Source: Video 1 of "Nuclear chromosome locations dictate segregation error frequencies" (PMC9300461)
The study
The authors ask whether all human chromosomes are equally likely to be mis-segregated in an error-prone mitosis. They use untransformed diploid cells, and induce errors with a low dose (62.5 nM) of Cpd-5, an inhibitor of the mitotic kinase MPS1.

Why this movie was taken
It is the untreated reference. RPE1-hTERT cells (human, untransformed) express H2B-mNeon, a fluorescent histone that labels the chromosomes, shown in grey. They are treated with DMSO, the solvent control; a companion movie shows Cpd-5. The cells were probably synchronised in G2 and released into mitosis, as in the matching figure, but the caption does not say so. Single panel. A clock in minutes is printed at top left, from 33 min to what reads as 87 min (the first digit is unclear); what time zero marks is not stated. The frame interval is not stated for this movie; the clock suggests about 3 min. The paper describes such movies as nine z-slices 2 µm apart. No scale bar.

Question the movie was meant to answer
How do the chromosomes behave through mitosis in a control cell, how long does it take, and are there any segregation errors?

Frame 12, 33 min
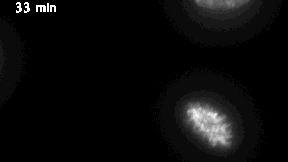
This human RPE1 cell is about to divide its replicated genome, normally 46 chromosomes of two sister chromatids each, between two daughters. H2B-mNeon sits in nucleosomes and so reports chromosome position and compaction; the spindle, kinetochores and membranes are unlabelled. In mitosis generally, condensin compacts the chromosomes, the nuclear envelope breaks down, and spindle microtubules capture the kinetochores. Unattached kinetochores recruit MPS1, which keeps the spindle checkpoint active and helps correct faulty attachments. Once all are attached, APC/C triggers cohesin cleavage and the sisters separate. Cpd-5 weakens the MPS1 step, so cells can enter anaphase with misattached chromosomes; this DMSO cell, with MPS1 intact, sets the baseline for timing and fidelity.

The cell has already spent about half an hour in mitosis and is most likely in late prometaphase, with its chromosomes gathered around the spindle equator and seen obliquely. At clock zero its partly visible chromatin was condensing within a rounded outline; by 3 min separate chromosomes lay scattered around a cleared centre, so the envelope probably broke down about then. The chromosomes then drew together, and at 30 min they formed an oval ring with a dimmer centre, as chromosomes around a spindle would look when viewed partly along its axis. Now the oval has kept its length but narrowed by about a quarter, so the chromosome disc is turning edge-on, tightening, or both. Arms still jut from its ragged edge, whereas the dimmer neighbour keeps the smooth border of a probably interphase nucleus. Part of the cell lay outside the field until now, so stray chromosomes at earlier times could have been missed.

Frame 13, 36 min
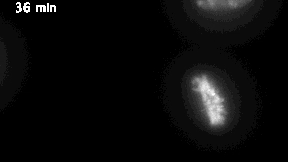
The spindle holds the chromosomes around its equator and the plate is swinging edge-on, so the cell is in late prometaphase, close to metaphase. Within one interval, the broad oval of H2B-mNeon chromatin has narrowed by a little over a quarter into a thick bar, while its length has not changed and its long axis has turned by roughly 25 degrees. A disc of chromosomes rotating toward edge-on would narrow in this way without shortening, so tilt probably explains much of the change. Real congression may add to it, driven by kinetochore motors such as CENP-E, chromokinesins pushing on the arms and growing and shrinking kinetochore fibres; the two cannot be separated in this projection.

Alignment looks incomplete: a loop of chromatin projects poleward from one end of the plate, and arms fray along its sides. Any kinetochores there that lack proper attachment would keep MPS1 signalling and hold off anaphase, though attachment is not visible here.

The whole chromosome set has also moved by nearly half a plate length while the upper neighbour stayed nearly still, so the spindle or the whole cell is being repositioned, probably through cortical dynein pulling on astral microtubules.

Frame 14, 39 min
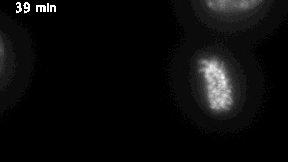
The cell is still in late prometaphase: its chromosomes stay gathered near the spindle equator, but the plate has probably tilted rather than become tighter. The H2B-mNeon bar keeps about the same length while it broadens and dims, and a slightly darker, mottled interior appears between brighter margins. A disc of chromosomes turned partly toward the viewer would look like this, because less chromatin overlaps along the line of sight. Loosening of the plate as chromosomes oscillate could contribute. Early sister separation is unlikely, since no clear gap divides the mass.

The bar has also rotated and moved toward the upper neighbour. The neighbours share some of the sideways shift but not the rotation, so the spindle itself is probably still being turned, perhaps by cortical dynein.

The chromatin projecting from one end of the plate persists, though it looks shorter and more open. Either its arms are being drawn in or the tilt foreshortens them. The lack of anaphase does not show that the checkpoint is still active: in HeLa cells anaphase waits until most cyclin B1 has been degraded after checkpoint silencing (PMC4169584), so it could be on or already off here.

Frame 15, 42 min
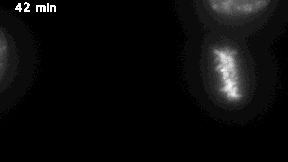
The spindle now holds essentially all the visible chromosomes in a narrow plate, so the cell is at or very near metaphase. The H2B-mNeon mass has kept its length but become about a third narrower and mostly brighter, losing its broad, mottled interior. That reversal within one interval supports the tilt explanation at 39 min: the plate has probably swung back edge-on, with some real tightening as kinetochore fibres centre the last chromosomes.

The looser chromatin at one end has drawn down to a short tuft, and no separate chromosome lies near either pole. Short projections still fray one face, probably arms trailing outside the plate, although late-aligning chromosomes are possible.

In-plane rotation has nearly stopped, but the plate has moved farther than its neighbours, so the spindle or whole cell is still shifting. The sisters remain together with no dividing gap, as expected while cohesin is intact; whether the checkpoint is already satisfied cannot be seen.

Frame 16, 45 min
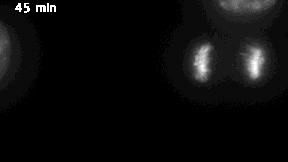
The cell has entered anaphase and pulled its sister chromatids into two well-separated sets. At 42 min the H2B-mNeon chromatin was a single plate; now two similar, parallel bars lie about one former plate length apart, with a clear gap between them. So much travel means sister separation began soon after the last frame, roughly 40 min after the probable envelope breakdown near 3 min. APC/C must already have triggered securin and cyclin B destruction, letting separase cleave cohesin. In HeLa cells anaphase starts only once most cyclin B1 has been degraded (PMC4169584), so the checkpoint was probably satisfied before the plate of 42 min, at a moment this label cannot show. Shortening kinetochore fibres (anaphase A) and spindle elongation (anaphase B) probably both contributed, but without poles visible they cannot be separated.

Each set is shorter than the plate, probably because fibres converge toward the poles. One set trails a thin chromatin projection toward the midzone, most likely a long chromosome arm still being drawn in. It remains connected and does not reach the sister set. No isolated lagging chromosome or bridge is visible, though dim or overlapping chromatin could be missed, and H2B cannot count chromosomes.

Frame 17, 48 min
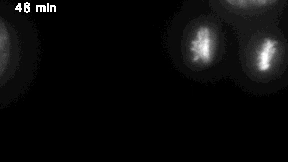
The daughter chromosome sets are still moving apart, so the cell is now in later anaphase. Their separation has grown by about a quarter, much less than the jump seen by 45 min, so the fastest visible travel is over. Much of this further separation is probably spindle elongation (anaphase B), with antiparallel microtubules sliding in the midzone and cortical dynein pulling on the poles, though neither is labelled here. The axis between the sets has also turned slightly, beyond the shift shared with the neighbours.

The thin projection that trailed toward the midzone is gone, which supports a long chromosome arm being drawn in, though tilt could hide it. The other set has broadened, with connected tufts on its poleward face. These are not lagging chromosomes; they may be chromatin curving around the pole, or a set turned partly toward the viewer.

The gap contains no visible bridge or isolated chromosome. Both sets remain bright and compact, so decondensation is not yet evident, and H2B cannot show whether a cleavage furrow has begun.

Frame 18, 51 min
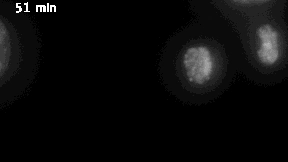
The daughter cells are probably entering telophase, as both chromosome sets begin to change from compact anaphase plates into nuclei. Each H2B-mNeon mass has become broader, dimmer and smoother-edged, while the left neighbour's nucleus keeps about the same brightness, so bleaching is an unlikely cause. Falling Cdk1 activity probably lets phosphatases reverse mitotic phosphorylation, so that chromatin loosens and the nuclear envelope re-forms around it, though no envelope marker shows this. Tilt may contribute, especially for the set that now looks like a rounded, mottled disc.

Separation has grown by only about a tenth, so anaphase B is nearly finished. The axis between the sets has swung by roughly 25 degrees, probably as the daughters reposition during cytokinesis or respreading.

The ragged poleward tufts have merged into the rounded mass, as expected for chromatin gathering around the pole. A small knob remains at that set's outer edge, perhaps an arm tip. The gap still shows no bridge or lagging chromosome.

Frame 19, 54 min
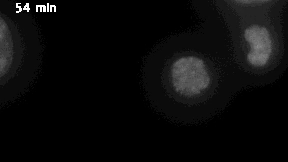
Both daughters are now clearly in telophase, unpacking their chromosomes and rebuilding nuclei. Each H2B-mNeon mass has spread and dimmed without comparable fading of the left neighbour. The left daughter's projected area has grown by roughly 40%, and its mottled texture has become nearly even inside a smooth, round outline. Falling condensin activity and protein import through newly formed nuclear pores probably drive this swelling, although more of the disc may also have turned toward the viewer.

The other daughter's nucleus has widened but become kidney-shaped, with a notch facing its sister. Persistent spindle microtubules or a bent chromatin disc could produce that notch; a tilt effect is also possible.

The sets have separated by only a few percent more, so anaphase B is essentially over. Their axis turned less than 10 degrees, mainly because the left daughter moved, perhaps while respreading.

The small knob has disappeared into the mass or out of view, consistent with an arm tip. No bridge, lagging chromosome or separate micronucleus is visible.

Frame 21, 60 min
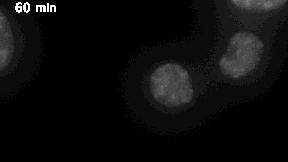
The daughters are moving from telophase into early G1, expanding their nuclei as the chromatin keeps loosening. Over 6 min the left nucleus has gained about a fifth to a quarter in projected area and the right one much more, roughly 60%, and both have dimmed, as expected when the same H2B-mNeon spreads through a larger volume. Nuclear import and addition of membrane probably drive the swelling, with flattening during respreading contributing; the right nucleus, which looked narrower before, may also have turned its broad face toward the viewer. Patchy brighter and darker domains now show in both, probably compact and open chromatin sorting out, perhaps with nucleoli starting to re-form.

The right nucleus has largely filled its notch with dimmer, probably thinner chromatin, so the indentation looks like a passing stage of reassembly.

The pair shifted about half a nuclear diameter together, the left daughter leading, while their spacing and axis barely changed and the left neighbour stayed nearly still. Joint respreading, perhaps with a midbody still linking them, could explain this. The faint haze between them is too diffuse to be a chromatin bridge, and no micronucleus is visible.

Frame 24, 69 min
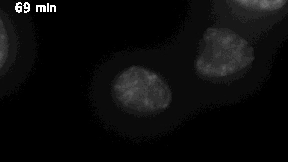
The daughters are continuing into early G1 and probably respreading and crawling apart, while their nuclei keep expanding, now more slowly. Over 9 min the left nucleus has gained roughly a quarter to a third in projected area and the right one about the same or somewhat more. Both dimmed by about a quarter while the upper neighbour stayed bright, as expected when H2B-mNeon chromatin spreads through a wider, perhaps flatter, nucleus. Nuclear import probably continues, but the left nucleus's change from a disc to an oval suggests that the spreading cytoskeleton is also stretching it.

Both daughters moved leftward, the left one farther. Their spacing first held, then grew by nearly a fifth, with almost no change in axis. This renewed separation comes well after anaphase B ended, so cell migration is more likely than spindle force; whether abscission has occurred cannot be seen.

Brighter foci now stand out against darker patches, consistent with compact chromatin and re-forming nucleoli. The right nucleus keeps a shallow dent with dim chromatin facing its sister, so the notch has not fully resolved. No bridge or micronucleus is visible.

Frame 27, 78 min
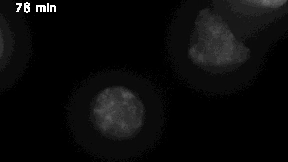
The daughters are in early G1 and crawling apart, while the fast phase of nuclear expansion seems to have paused. The left nucleus keeps nearly the same projected area and brightness but relaxes steadily from an oval to a disc. Its main H2B-mNeon foci keep their relative places, so the nucleus is probably being reshaped rather than rolling over, perhaps as cytoskeletal tension eases.

The right nucleus does the opposite. Its dent facing the sister has flattened, but it becomes triangular, with one corner drawn out and a new concavity facing the upper neighbour. Actin and microtubules pulling on a soft, young nucleus, or crowding by that neighbour, could do this.

Spacing between the nuclei has grown by about a third, mostly because the left one moved away steadily; the neighbours shifted much less. This supports cell migration over spindle force, though abscission remains unseen. No chromatin strand follows the separating nuclei and no micronucleus appears, so no gross segregation error is evident.

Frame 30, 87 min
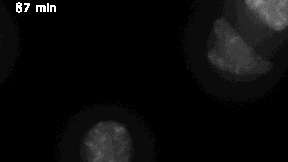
The daughters continue to crawl apart in early G1, while outside forces probably reshape their soft young nuclei. Spacing has grown by about another 30%. The left daughter moves away steadily, whereas the right one hesitates before moving. The neighbours head in different directions, so field drift cannot explain this.

The left nucleus narrows and lengthens slightly along its path while its H2B-mNeon foci keep their arrangement, suggesting stretching by the migrating cell's cytoskeleton rather than rolling.

The right nucleus becomes narrower and nearly crescent-shaped as the upper neighbour advances toward its concave side, and it then retreats in roughly the same direction as the neighbour moves. That fits crowding. However, the concavity was already present at 78 min, before this advance, and did not clearly deepen through 84 min, so crowding may only accentuate a shape begun by the cell's own cytoskeleton. Cell borders and cytoskeleton are unlabelled, so contact is not shown. Its projected area shrinks by perhaps a tenth without clear brightening, so the nucleus is probably being deformed or tilted, not recondensing its chromatin.

No bridge or micronucleus is visible, though part of the left daughter has left the field. This control cell separated its sisters between 42 and 45 min, roughly 40 min after probable envelope breakdown, and shows no gross segregation error; H2B cannot exclude a whole-chromosome error hidden inside either nucleus.

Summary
Mitosis shares duplicated chromosomes between two daughters: microtubules capture kinetochores, the checkpoint delays anaphase until attachment is complete, and cohesin cleavage then frees the sisters. H2B-mNeon shows only the chromatin, so these molecular steps are inferred. The cell, partly outside the field at first, was condensing its chromatin at 0 min and had scattered, separate chromosomes by 3 min, so its envelope probably broke down about then. The chromosomes gathered into an oval ring by 30 min. From 33 to 42 min this disc became a narrow plate of unchanged length, probably by turning edge-on as well as tightening, while plate and cell moved about one plate length. By 45 min the sisters formed two well-separated sets, which moved farther apart more slowly through 48 min. From about 51 min the sets broadened and dimmed, consistent with telophase decondensation and nuclear rebuilding. By 60 min both daughters had expanding, patchy nuclei typical of the passage into G1. Until 87 min they moved apart, probably by migration, and their nuclei changed shape: one became a disc and then slightly elongated, while the one beside the upper neighbour became nearly crescent-shaped.

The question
For this one cell the movie gives both behaviour and approximate duration. Chromosomes gathered in orderly fashion, sisters separated between 42 and 45 min, and chromatin was visibly decondensing by 51 min. From probable envelope breakdown (about 3 min) to anaphase took roughly 40 min, and to early decondensation nearly 50 min; without an envelope marker the start is uncertain by a frame or two. The companion Cpd-5 cell went from smooth nucleus to anaphase in about 12 min with chromatin trailing between the sets, as expected if a weakened checkpoint no longer waits. Another untreated RPE1 cell of the study, with labelled centromeres, took about 23 min from scattered kinetochores to anaphase, so this control may be slow or simply variable. No isolated lagging chromosome, bridge or micronucleus appears at 45-87 min, whereas compact chromatin left between the Cpd-5 daughters is obvious; the short projection at 45 min stayed connected to its set and was gone by 48 min. Small or overlapped errors, brief events between frames, stray chromosomes outside the field before 33 min and whole-chromosome gains or losses remain possible, and one cell gives no error rate.

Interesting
First, the daughter nucleus beside the upper neighbour bends into a near-crescent by 87 min, its concave side facing that neighbour. Crowding may deform soft, newly built nuclei, but the concavity was present by 78 min, before the neighbour advanced, so confidence is low to moderate. Imaging membranes, actin and lamin A/C, or ablating the neighbour, would test this.

Second, the same nucleus has a notch facing its sister from 54 min, still traceable as a dim dent at 69 min; the other daughter shows no comparable notch. Persistent midzone microtubules might obstruct reassembly there, but tilt or a bent chromatin disc could also explain it, so confidence is low. Tubulin and lamin B1 imaging in 3D across many daughter pairs would help.

Third, the chromosomes rotate and move about one plate length between 33 and 42 min, then separate within about 3 min of the narrow edge-on view. Spindle repositioning may continue until just before anaphase; confidence in the motion is high, in its cause low. Tracking poles and cell cortex, with acute dynein or NuMA depletion, would separate spindle from whole-cell movement.

